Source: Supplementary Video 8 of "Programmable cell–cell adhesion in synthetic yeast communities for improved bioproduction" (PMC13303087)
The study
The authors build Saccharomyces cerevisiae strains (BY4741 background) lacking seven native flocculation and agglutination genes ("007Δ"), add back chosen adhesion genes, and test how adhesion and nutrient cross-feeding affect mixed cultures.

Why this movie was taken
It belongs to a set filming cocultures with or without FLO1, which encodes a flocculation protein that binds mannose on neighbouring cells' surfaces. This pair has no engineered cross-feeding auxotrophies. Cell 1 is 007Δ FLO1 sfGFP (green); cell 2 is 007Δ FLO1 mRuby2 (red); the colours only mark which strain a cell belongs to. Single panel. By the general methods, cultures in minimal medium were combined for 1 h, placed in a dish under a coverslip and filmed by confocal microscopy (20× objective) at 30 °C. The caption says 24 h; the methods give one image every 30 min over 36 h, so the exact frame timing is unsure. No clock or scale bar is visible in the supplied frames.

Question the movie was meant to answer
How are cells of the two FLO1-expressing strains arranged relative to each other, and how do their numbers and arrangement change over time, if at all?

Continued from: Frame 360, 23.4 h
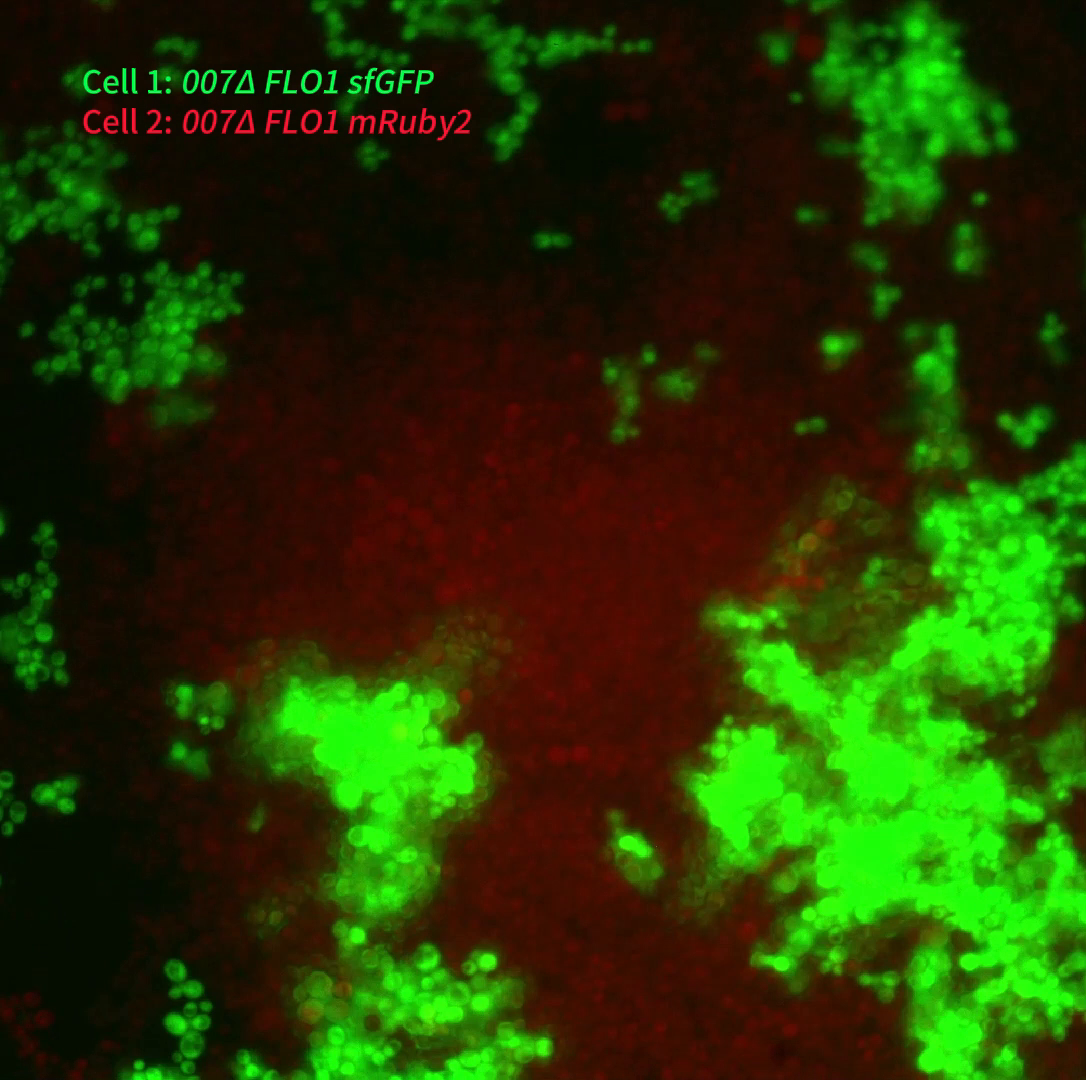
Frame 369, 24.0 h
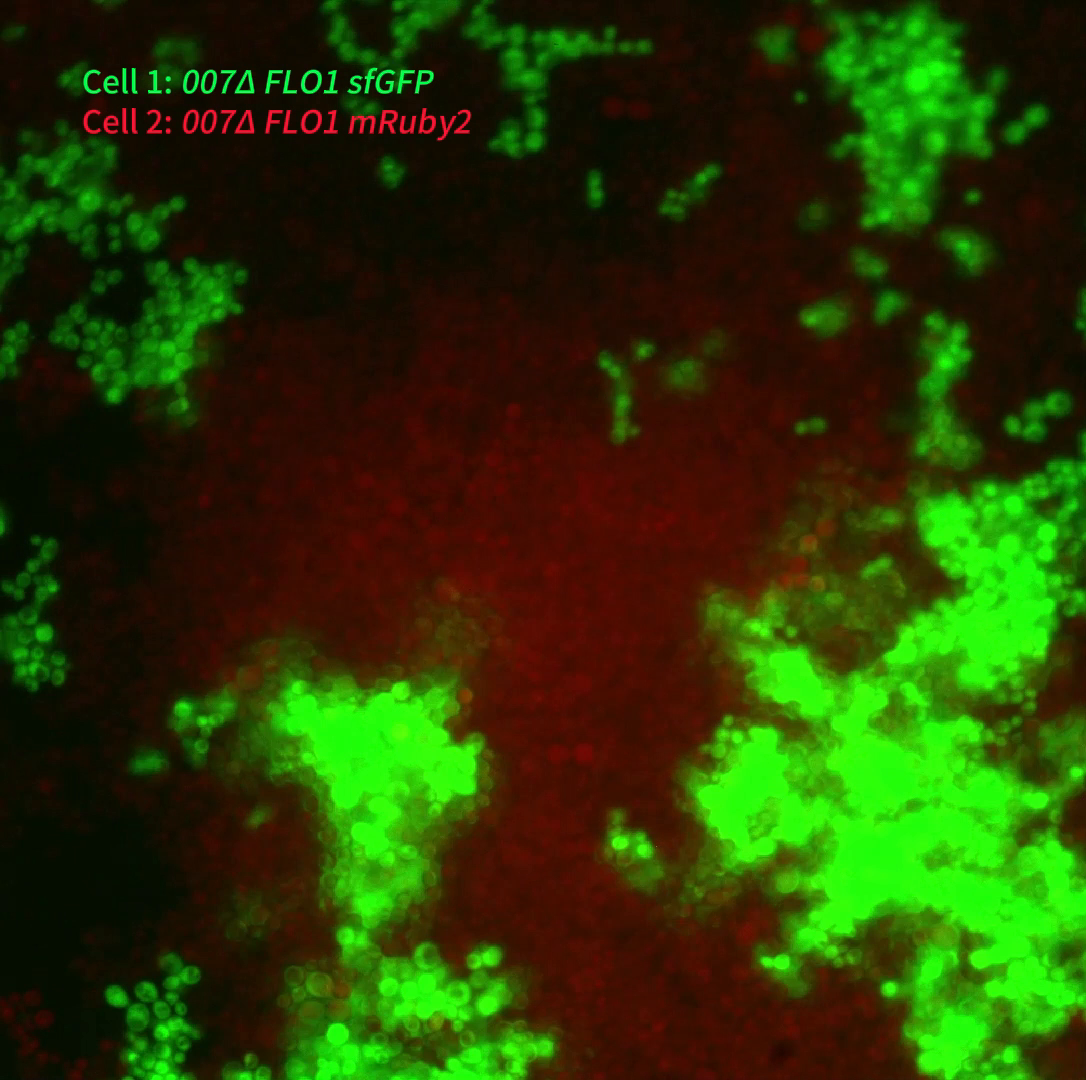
The sfGFP network ends the movie still condensing, in one step between 23.9 and 24.0 h. Its lobes fill in and the arm toward its largest neighbour becomes more solid, probably through budding, stacking and Flo1 holding walls that meet. The bridge below the family around the enclosed mRuby2 cell thickens again, so its weakening was temporary. That cell still appears as a single spot, and the lagging sfGFP doublet is still two cells, so neither has visibly gained a cell since the first hours.

Loose groups keep exchanging: a small far-left group disappears, while the chain at the lower left becomes a cluster too quickly for budding alone. Above the network, the faint sfGFP layer thins, but a few bright mRuby2 cells keep sfGFP neighbours, consistent with cross-strain adhesion.

Over 24 h, sfGFP numbers rise greatly through division plus arrivals. mRuby2 spreads into an uncountable carpet that covers nearly nine-tenths of the ground sfGFP leaves free and all of it around the network. Despite their shared adhesin, the strains mostly form same-strain domains touching at borders, probably because daughters and clusters join before single cells can mix. The FLO1-free coculture of this set also ends in same-strain domains, so these do not require Flo1; its contribution here remains inferred.

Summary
Flo1 on each strain should bind mannan on either strain's walls, while budding leaves daughters beside their mothers and drifting cells bring new contacts. At 0 h, mRuby2 cells formed one floc plus scattered cells, and sfGFP cells were mostly single. Buds became clear from about 1.6 h after a lag. Until about 12.5 h both strains grew mainly as same-strain families that also shed pairs, with sfGFP area doubling about every 2.8 h. The mRuby2 floc spread into a carpet.

From about 14 h, sfGFP cells appeared too quickly for budding alone, probably drifting in or settling. By 16.6 h they had built a loose network at the carpet's lower right margin. The mRuby2 carpet grew around and between its lobes at the same time, filling almost all the ground there by about 18 h. The network thickened, stacked and joined the neighbouring family by 23.4 h, while small groups still broke away. At 24 h, large sfGFP masses stood within an mRuby2 carpet whose core had almost no sfGFP groups. Flo1 probably held many contacts, but crowding, settling and still medium could contribute.

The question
The two FLO1 strains are arranged mostly as same-strain domains that meet at their borders, with only local mixing. Both multiply: sfGFP goes from about a dozen cells to uncountable masses, and mRuby2 from one floc and scattered cells to a carpet over nearly nine-tenths of the ground sfGFP leaves free. Arrangement changes from separate families (12.7 h), to a loose sfGFP network (16.6 h), to fused, stacked masses (20.6 and 24.0 h). Arrivals, stacking and saturated sfGFP prevent counting or comparing growth rates late on.

The FLO1-free movie of this set (Video 7) also ends in same-strain domains, so Flo1 is not needed for them. It differs in stability: while cells were sparse to moderately dense, about half to three-quarters of the sfGFP area stayed in place from one image to the next, against 80 to 98% here. This fits Flo1 holding groups, but that field drifted as a whole and started sparser, so one pair of movies cannot prove it.

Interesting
1. sfGFP families differ in cell size: cells in the family low below the floc are about 22 units across, against about 16 in loose groups at the lower right (15.4 h, relative scale). Some mRuby2 patches look large-celled too. Inherited ploidy differences are possible: haploid BY-derived populations often become diploid in long cultures (PMC8496219), and diploids are larger (PMC9883461). Local growth conditions could also act. Confidence is moderate for the difference, low for the cause. Measure sizes in traced families and DNA content by flow cytometry.

2. The strains spread differently despite sharing FLO1: sfGFP makes dense, branched clumps, mRuby2 a diffuse carpet. Without FLO1 the sfGFP strain also makes the denser masses, so the difference may lie in the strains or the dim marker instead of adhesin level. Confidence is low to moderate. Swap markers, stain surface Flo1, start from dispersed cells, and add mannose or remove calcium.

3. The enclosed mRuby2 cell and a nearby single never visibly divide, yet both more than double in brightness by 9 h while typical mRuby2 cells do not. They were probably alive and making marker without division to dilute it, instead of dead. A small sfGFP doublet likewise stays two cells to the end. Confidence is moderate that they did not divide, low on why; stacking may hide daughters late. Use a viability dye and confocal stacks of many such cells.

